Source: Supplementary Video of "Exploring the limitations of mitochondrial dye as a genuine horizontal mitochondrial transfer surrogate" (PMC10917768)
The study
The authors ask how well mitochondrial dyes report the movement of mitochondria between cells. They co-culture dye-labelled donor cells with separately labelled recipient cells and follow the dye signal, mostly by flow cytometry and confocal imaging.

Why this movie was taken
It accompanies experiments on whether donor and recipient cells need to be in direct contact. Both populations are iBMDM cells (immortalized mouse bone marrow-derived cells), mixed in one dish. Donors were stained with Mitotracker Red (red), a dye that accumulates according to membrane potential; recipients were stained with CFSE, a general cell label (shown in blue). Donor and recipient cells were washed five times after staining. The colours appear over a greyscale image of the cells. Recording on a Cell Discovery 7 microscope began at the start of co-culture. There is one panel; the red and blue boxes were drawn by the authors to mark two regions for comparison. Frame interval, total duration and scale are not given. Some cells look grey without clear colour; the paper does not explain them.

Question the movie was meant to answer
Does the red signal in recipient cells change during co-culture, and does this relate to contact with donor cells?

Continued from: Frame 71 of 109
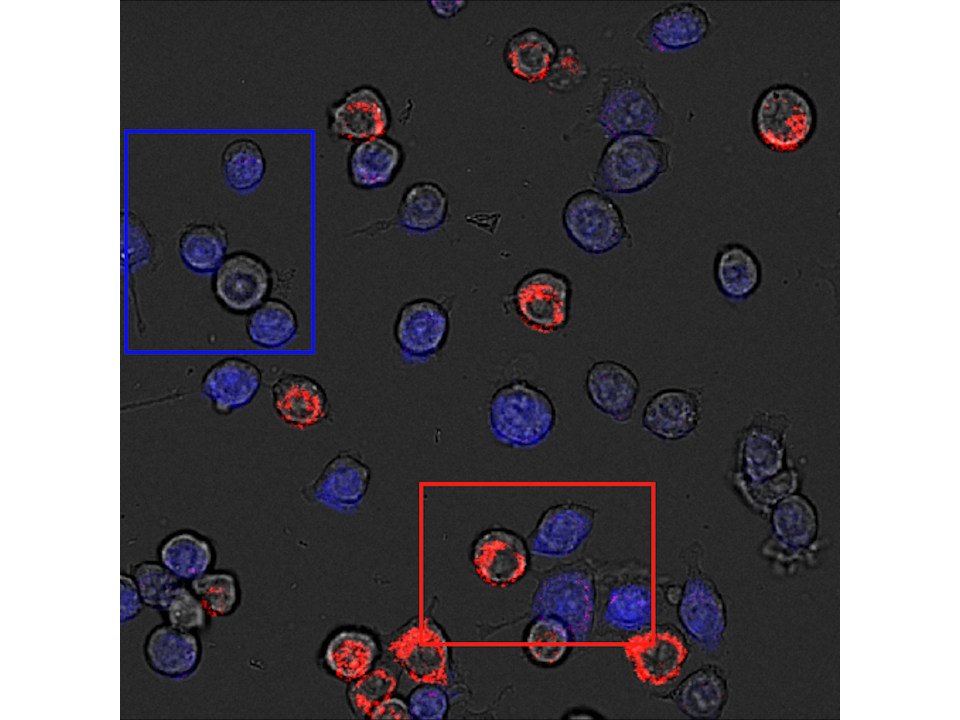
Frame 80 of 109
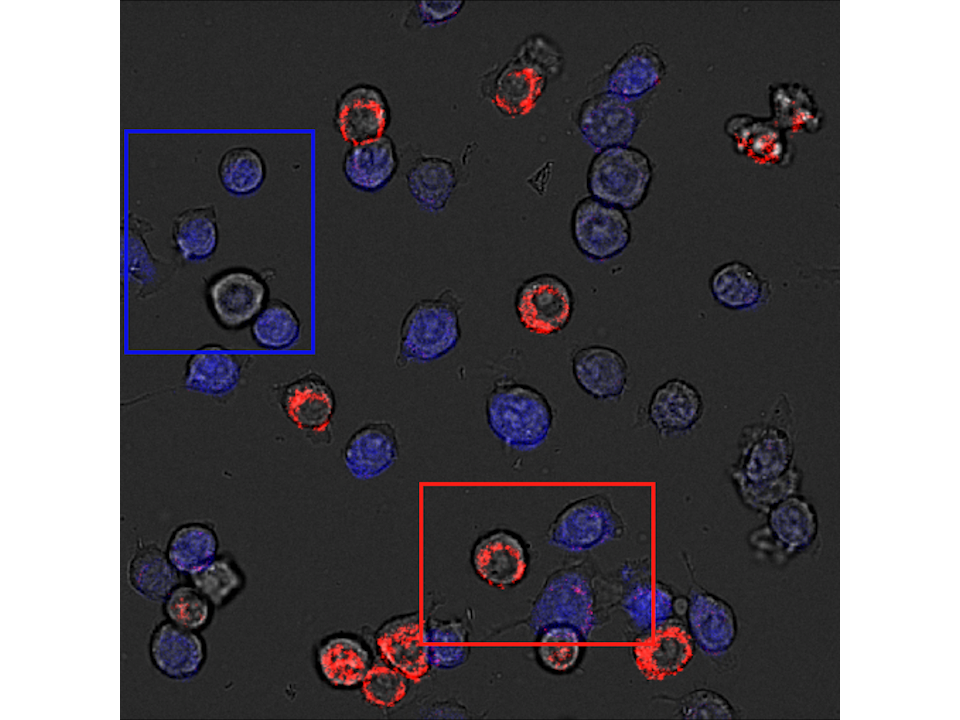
The large, rounded donor at the upper right changes abruptly between frames 77 and 79: it pinches into a dumbbell, then becomes two similar-sized, blebbing lobes, each with MitoTracker. This fits cytokinesis, with the contractile ring splitting the labelled mitochondria between daughters, although the strong blebbing and granularity leave apoptosis possible until the lobes respread or break up.

Recipients keep faint label rather than accumulating it strongly. In the mixed region, the flattened recipient retains its arc, and the recipient beside the corner donor carries recurring specks. The upper one shows specks both while its tail reaches the left donor and after it withdraws. Contact may contribute, but leaked dye caught by polarized mitochondria still fits. In the donor-poor box, the top isolated recipient and the lower-corner one keep weak, fluctuating specks with no donor touching them, while the recipient by the grey cell stays negative. The speckled recipient from the top edge joins the trio, turning it into a chain of four.

In the lower-left cluster, MitoTracker appears in both presumed daughters, then only in the formerly grey one as its sister blurs, strengthening the focal explanation.

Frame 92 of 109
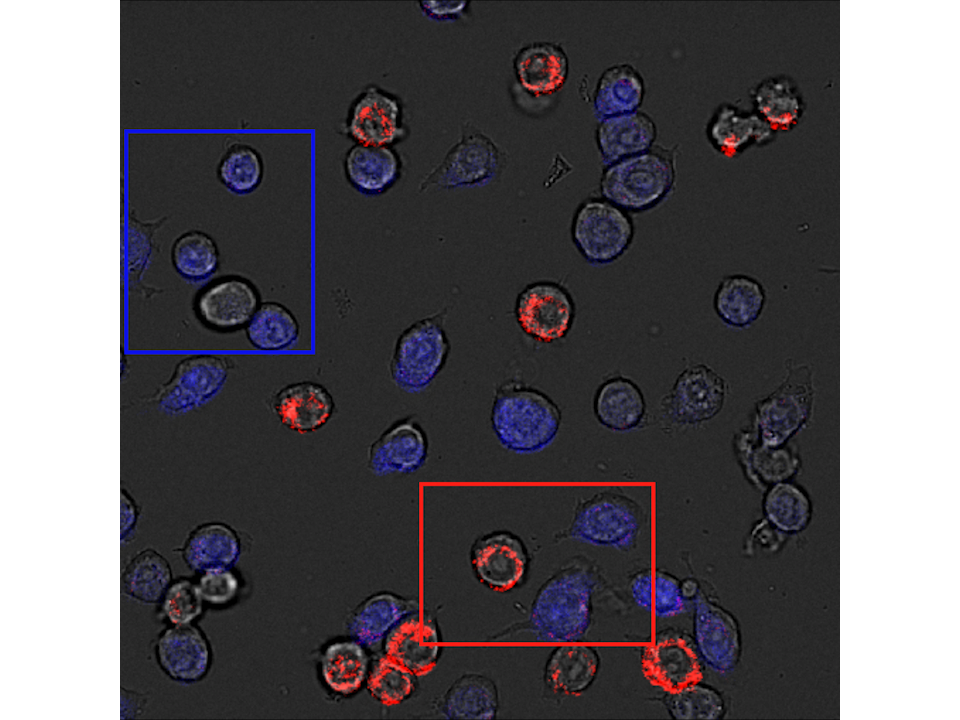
Recipients keep faint MitoTracker label, and one case points toward donor proximity. The recipient at the mixed region's lower corner spreads over the neighbouring donor and gathers above it; where they meet, its specks become unusually prominent around frames 86–88, then weaken by frame 92. By frames 88–90 they lie in a CFSE-filled lobe that extends beyond the donor's outline, so projected donor mitochondria explain them poorly. The cell already held some specks before this, and local uptake of leaked dye or small fragments during contact could have added more; changes of focus may explain the fading.

The flattened recipient keeps specks after the small donor beneath it separates, so its signal is not merely that donor's overlap. In the donor-poor box, the top isolated recipient and the lower-corner one carry their clearest specks so far, with no donor touching either. Speckled area in distant recipients has roughly doubled since frames 46–59, whereas it has barely changed beside donors, so the two are drawing closer.

The two upper-right lobes smooth into rounder neighbouring cells by frames 84–86, supporting cytokinesis, but become irregular and granular again. Both retain MitoTracker, increasingly in patches, so failing daughters or apoptosis remain possible.

In the lower-left cluster, the blurred presumed daughter regains MitoTracker, then turns grey again, consistent with focal shifts.

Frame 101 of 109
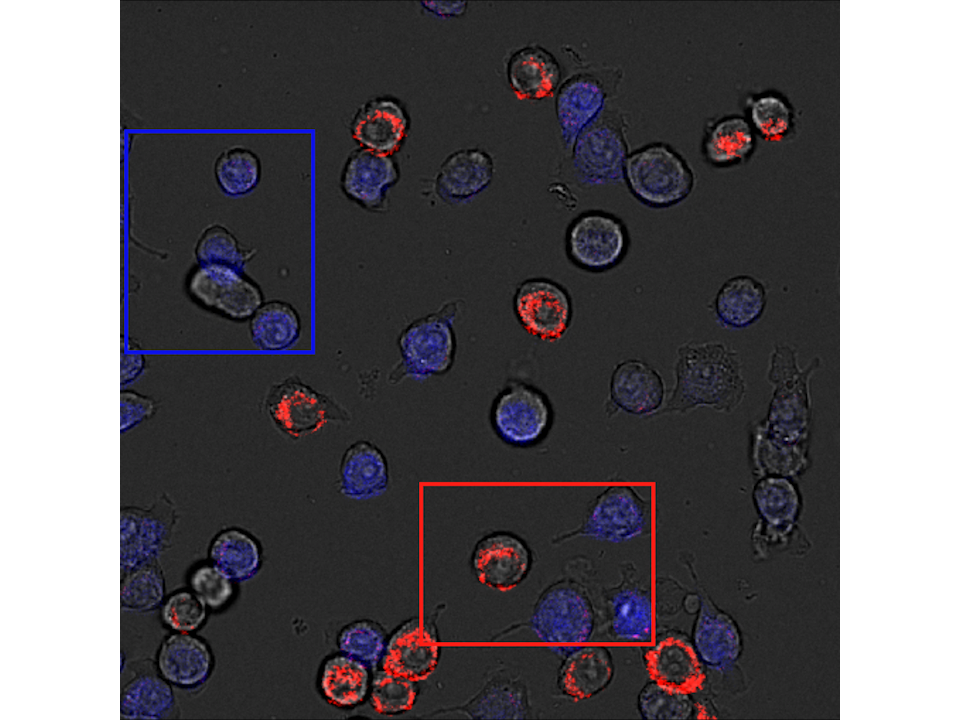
The two upper-right lobes now look much more like surviving daughters than a dying cell. After more irregular blebbing through about frame 95, they round up, smooth out and separate by frames 99–101, each keeping MitoTracker-labelled mitochondria. This supports completed cytokinesis, although neither has respread.

Recipient label stays faint and scattered. The flattened mixed-region recipient and its upper neighbour keep their specks, and the strongly CFSE-positive recipient that moves in beside them from the corner donor carries specks of its own. Faint specks also appear in recipients away from donors, which still fits leaked dye captured by polarized mitochondria.

The recipient above the bottom donors rounds up with specks around much of its periphery, including away from the donors, so its label is not simply their overlap. The recipient that joined the chain from the top edge now approaches the uppermost donor and is already speckled before they meet, so that contact cannot be the origin of its label.

In the donor-poor box, the grey cell elongates beneath an advancing recipient, possibly dividing; neither shows convincing MitoTracker. The top isolated recipient and the lower-corner one in the same box still carry faint specks.

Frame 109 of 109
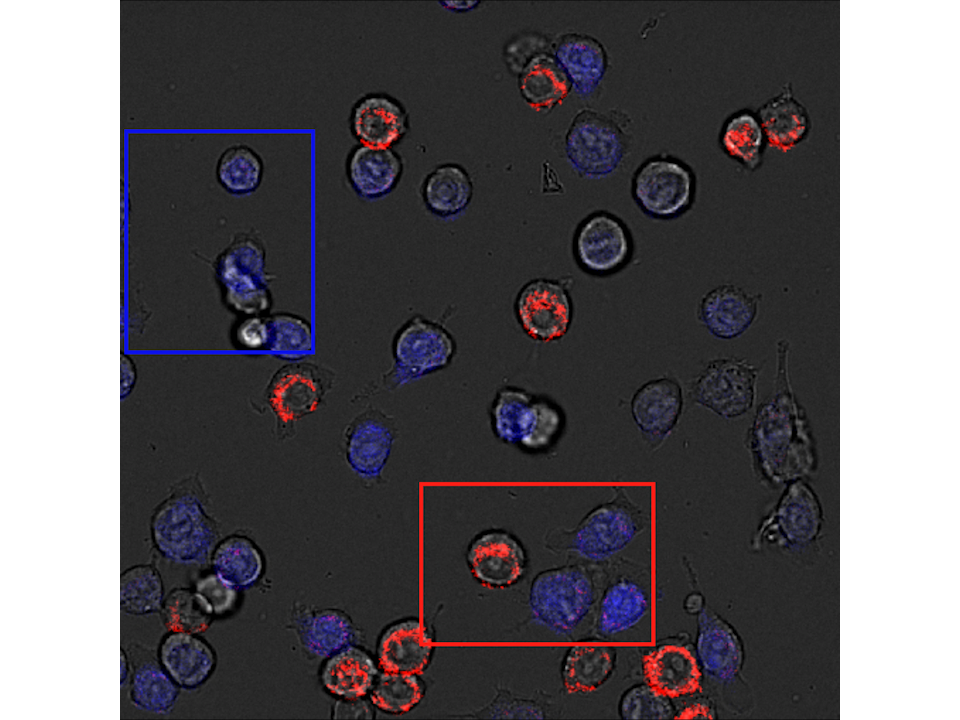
The clearest test of overlap comes from the recipient above the bottom donors: it spreads and crawls away from them by frames 105–109, carrying MitoTracker specks across its body. Its label is therefore its own and not projected donor mitochondria. Uptake during contact remains possible, but so does leaked dye captured by its polarized mitochondria. The flattened mixed-region recipient and its upper neighbour keep their specks, and the recipient now pressed against the uppermost donor keeps those it brought with it, mostly on the side away from that donor.

Between frames 106 and 108, the grey cell in the donor-poor box pinches into two bodies, as the suspected division predicted. The large CFSE-labelled cell near the middle also becomes a pair after rounding up, probably by division, with one lobe above focus. A recipient from the former trio stays round with a bar across its middle, probably a metaphase plate. One upper-right daughter respreads, supporting survival.

By the end, recipients carry faint label but no donor-like network. It is heavier near donors, yet two donor-poor-box recipients that never visibly touched a donor have it too. Contact was neither sufficient nor clearly required; no mitochondrion was seen crossing.

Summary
Donor mitochondria hold MitoTracker through their membrane potential, while CFSE marks recipients throughout the cell. At frame 1 the labels are separate. The macrophage-lineage cells then spread, crawl and make and break contacts. The first faint specks appear in recipients near donors over frames 9–14 and persist there through frame 31. A simultaneous, reversible dimming of all donors (frames 32–37, restored at 38) was almost certainly a detection change; recipient specks vanish and return with it, more numerous afterwards, so that step may be partly instrumental. Speckled area beside donors then holds at about 6–8% of the CFSE-labelled area. Two to three cell diameters away it climbs from about 0.1% (frames 1–14) to 1–2% (38–59) and 3% (81–109). Two donor-poor-box recipients that touch no donor are speckled from about frames 46 and 53. Label always stays far below donor networks. Some cells appear to divide: a donor at frames 55–57, another at 77–79, the grey cell of the donor-poor box at 106–108 and the large central recipient by 108. No mitochondrion was seen crossing.

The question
Partly answered. MitoTracker signal in recipients does change, from almost undetectable at the start to faint, persistent specks. It relates to donor proximity: specks come earlier and stay denser beside donors, and the mixed-region recipients are labelled sooner and more strongly than those in the donor-poor box. Contact is not sufficient, since the lower recipient of the lower-left cluster is nearly negative at frame 45 against its donor, and the recipient that repeatedly touches the donor below the donor-poor box (frames 45–63) gains at most a few specks. Nor does it look strictly necessary, since the top isolated recipient of the donor-poor box and the one beside the central donor become speckled without ever visibly touching a donor, and another is speckled before it reaches the uppermost donor. Very thin or out-of-focus contacts, or contacts before recording, may have been missed. Leaked dye recaptured by polarized mitochondria, enriched close to donors, explains both patterns most simply; vesicles or fragments could contribute. In astrocyte–neuron co-cultures MitoTracker reaches recipient mitochondria without donor mitochondria or contact [PMC13030966]. The movie cannot separate transferred mitochondria from transferred dye, and few cells, focal shifts and near-threshold signal limit it.

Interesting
First, recipient label stays speckled, often in an arc around the probable nucleus, and never forms a donor-like network. It could mark the recipient's own dye-capturing mitochondria, or fragments in endosomes. I am fairly sure of the pattern, not its cause. Donors carrying a genetically encoded mitochondrial protein alongside MitoTracker, with a lysosomal marker in recipients, would separate these.

Second, recipients in similar positions differ. In the lower-left cluster one is clearly speckled at frame 45 and the other gains specks only by about frame 71; the large, bright, isolated recipient near the middle stays nearly negative while its isolated neighbour is speckled. Membrane potential, focal height, or dye export could vary; MitoTracker is a known substrate of the efflux pump P-glycoprotein [PMC13030966]. Confidence in the difference is fair, in its cause low. Z-stacks, measured potential, an efflux blocker and unstained-donor controls would test this.

Third, the upper-right donor blebs for a long time after pinching (frames 79–95), yet its lobes round up, both keep MitoTracker and one respreads by frame 109. This suggests division with delayed recovery, perhaps from dye or light stress. I am fairly confident of division, unsure of stress. Chromatin imaging and unstained or less-illuminated cells would test it.

